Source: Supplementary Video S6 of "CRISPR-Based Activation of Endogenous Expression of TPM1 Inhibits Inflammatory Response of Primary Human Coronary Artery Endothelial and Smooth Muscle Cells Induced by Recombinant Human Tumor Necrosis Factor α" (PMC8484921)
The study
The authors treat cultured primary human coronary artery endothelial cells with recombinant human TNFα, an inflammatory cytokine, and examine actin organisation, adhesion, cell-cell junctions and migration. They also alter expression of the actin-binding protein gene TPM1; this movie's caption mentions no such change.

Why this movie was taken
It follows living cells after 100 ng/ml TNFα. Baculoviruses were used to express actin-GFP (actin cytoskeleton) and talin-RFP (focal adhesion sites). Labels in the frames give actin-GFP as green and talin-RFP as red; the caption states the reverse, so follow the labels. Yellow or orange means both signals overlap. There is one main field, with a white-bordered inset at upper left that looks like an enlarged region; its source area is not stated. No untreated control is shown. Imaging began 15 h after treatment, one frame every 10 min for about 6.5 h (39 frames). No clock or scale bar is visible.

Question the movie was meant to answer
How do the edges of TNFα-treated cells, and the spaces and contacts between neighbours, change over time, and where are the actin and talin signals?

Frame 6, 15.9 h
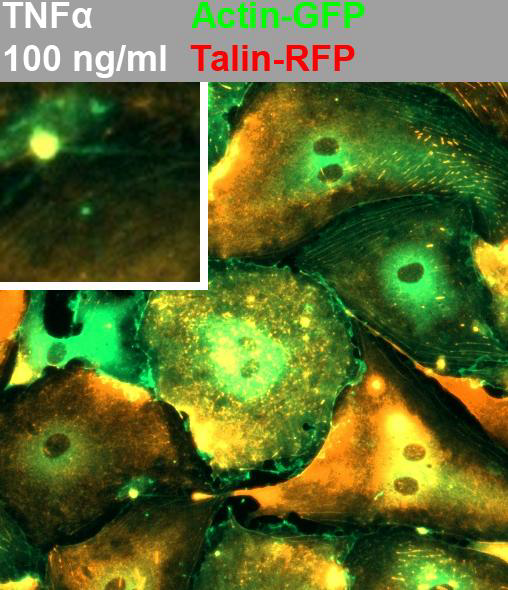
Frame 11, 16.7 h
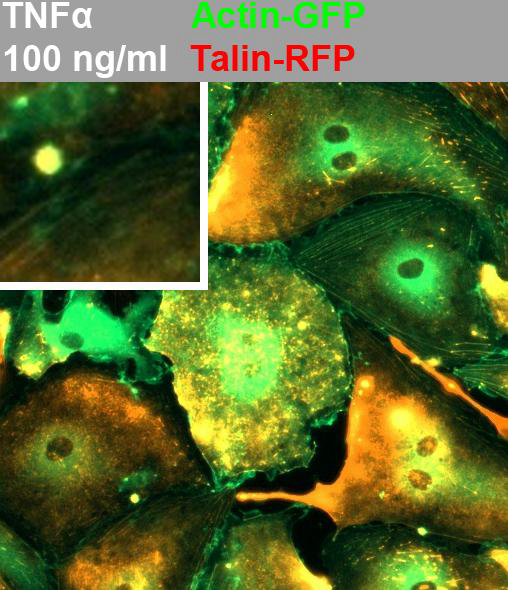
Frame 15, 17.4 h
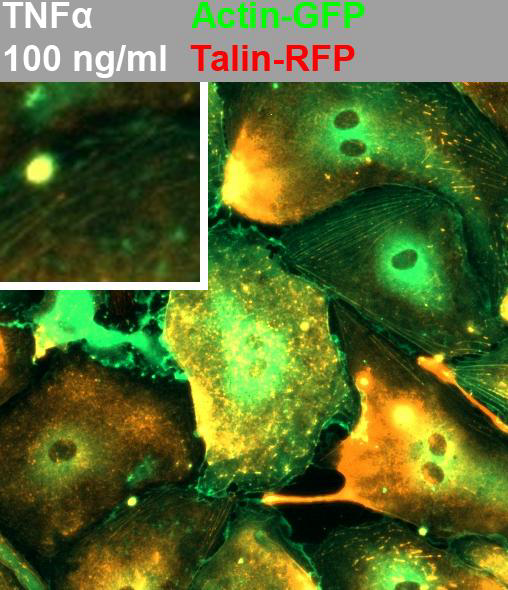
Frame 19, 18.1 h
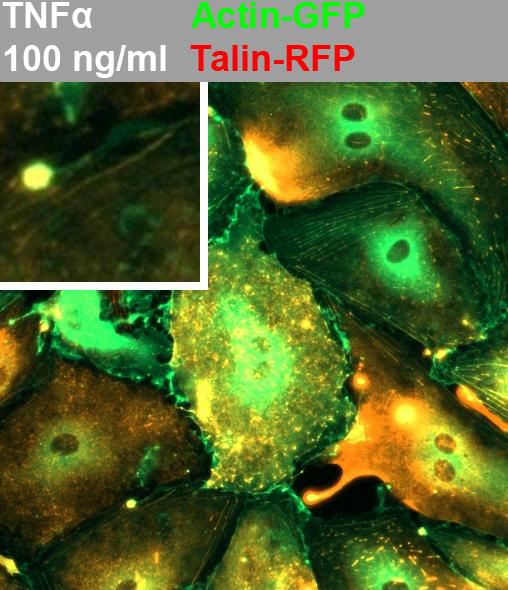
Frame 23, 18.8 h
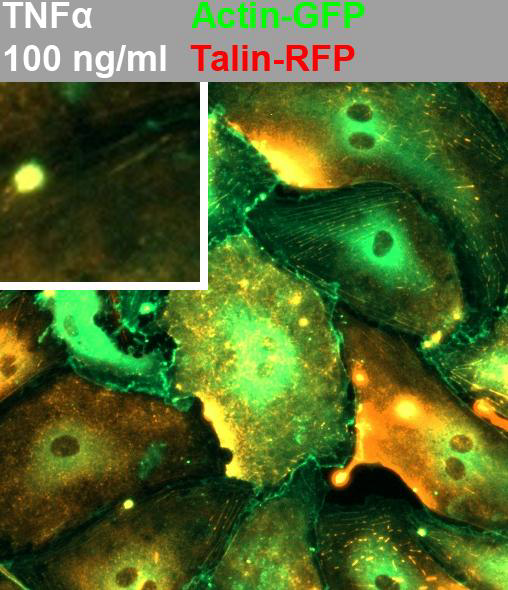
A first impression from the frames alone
A migrasome-like body gains talin as a cytoplasmic spindle approaches it along the thread, then outlasts the thread by hours. Seen: at 15.3 h the tail's bright, talin-rich end lies well away from an actin-rich patch. At 15.5 h it reaches further toward that site, as a spike pointing at an actin bead. At 15.7 h the spike has left the inset and the bead is a rounded body positive for actin and talin. The thread fades by about 16.5 h, but the body stays at a fixed place to 21.5 h. Established: migrasomes grow on retraction fibres and can remain after the fibres break. Inference: the order (actin bead first, talin-rich cytoplasm arriving, then withdrawal) suggests filling by a moving bolus from the tail, not just swelling of membrane already there. A pinched-off tail tip is the main alternative.

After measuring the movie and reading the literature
A cell's tail leaves a bright blob behind
In one event in one movie, a TNFα-treated endothelial cell pulled in its tail, a blob of tail cytoplasm moved towards a bead at the tail's far end and back again, and between two frames 10 minutes apart the bead became bright while the blob shrank by about 30-40%; the bead then stayed for about six hours.

What could not be tested comes first. No frame shows material passing, no membrane or tetraspanin marker was used, and there is no untreated movie with these reporters. The sequence is one event in one cell; of five tail withdrawals looked at in two movies, only this one shows it.

What is seen matches the first reader's description. At 15.0-15.2 h a talin-rich tail ends in a dim, more actin-like foot, joined by a thin neck. At 15.3 h the tail material is a spindle clear of the cell, with an actin-rich patch beyond. At 15.5 h the spindle has moved about 18 pixels towards an actin bead that already carries a little red, with a thread across the gap. At 15.7 h the spindle has drawn back and the bead is a round body, clipped in both channels. The thread is gone by frame 10; the body lasts to 21.5 h with slow drift. The inset is a true enlargement.

A budget was attempted. Between frames 4 and 5, at one threshold, the spindle loses 59 pixels and the bead gains 62; red falls 13.1k and rises 11.3k. Across thresholds total red falls 5-15%. Several results count against a clean transfer: green rises more in the bead than it falls in the spindle, many pixels are clipped, total red falls another 16% by frame 10, the spindle varies with no bead change, and some red already lay near the foot. Delivery from spindle to bead is favoured, about 75%, not shown.

The route is unresolved. The spike may have touched the bead and pinched off, or fluid may have passed along the thread. Video 5 shows that plain necking-off occurs in these cultures, so pinch-off is the likelier last step. The reader's 'filling by a moving bolus' is partly supported.

The paper presents this movie as migrasome formation, and its text describes formation at fibre tips, breakage and persistence at contacts. Figure 10 draws the foot becoming a ring, a second swelling on the fibre, breakage, and the swelling leaving with the cell. The timed talin gain and out-and-back movement were not found in the parts examined; Figure 7, on TPM1-altered cells, was not opened. Elsewhere, growth by receiving cytosol, puncta coalescing on fibres and vesicle delivery are known. What is left is a single example, at 10 min sampling, of possible fast bulk delivery: a modest lead.

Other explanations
1. Tail-tip pinch-off onto or beside the foot, about 47%. For: Video 5 F60-62 shows a bud necking off and staying round (289-302 px to F80). Against as the whole story: an actin bead and a gap come first. The contact itself was not seen.
2. Lumen flow along the thread (the reader's filling), about 28%. For: thread at F4, bead already weakly red, similar red loss and gain. Against: no material seen in the thread; about 60 px moved in under 10 min; not repeated.
3. Foot material rounding up and concentrating, about 18%. For: same site; box red of 7-13k before the event; green gain larger than spindle loss. Against: box red still doubles F4-F5; simultaneous spindle loss is left to chance or return to the cell.
4. Floating or neighbour-derived particle, about 5%. For: free bodies land on cells in Video 7. Against: bead at the site in F4 and tied to a thread F6-F9.
5. Display artefact, splice or inset error, about 2%. Against: inset equals main field, frame differences even at 13-15 grey levels.

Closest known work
Nearest: PMC8484921 (source, passages and figures opened): same event and scheme. Left over: the talin gain timed with spindle loss, and its out-and-back movement, in one event.
PMC9950420 (passages opened): puncta move along retraction fibres and coalesce into swellings that become migrasomes; swellings move on pulled tubes. Same: mobile material on a fibre builds the body. Differs: membrane dye/TSPAN4 and small puncta, no large withdrawing cytoplasmic spindle in the passages read.
PMC9786993 (review, passages opened): migrasomes grow as they receive cytosolic content from the cell body; cites the discovery paper PMC4650581, which could not be opened.
PMC11291916 (passages opened): Myosin-5a carries vesicles into migrasomes; vesicles, not bulk cytoplasm.
PMC11900186 (passages opened): tension-driven bulging at tubular junctions.
PMC7617726 (review, one passage opened): cargo encapsulation, nothing closer found.
PMC5674152, PMC10397319 (abstracts only): integrins at migrasome sites.

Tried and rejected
Inset artefact: rejected by template match. Exact fixed position: softened; a local registration jumped 32 px and was discarded. Exact conservation: rejected; red falls 5-15% by threshold, green does not balance between the two bodies, total red drifts down later. Second transfer at F8, when the bead elongates and the spindle enlarges: no matching bead gain. Same order in Video 5: not found. Foot intensity from boxes: background-sensitive, but reported because it leaves the foot-only rival open.

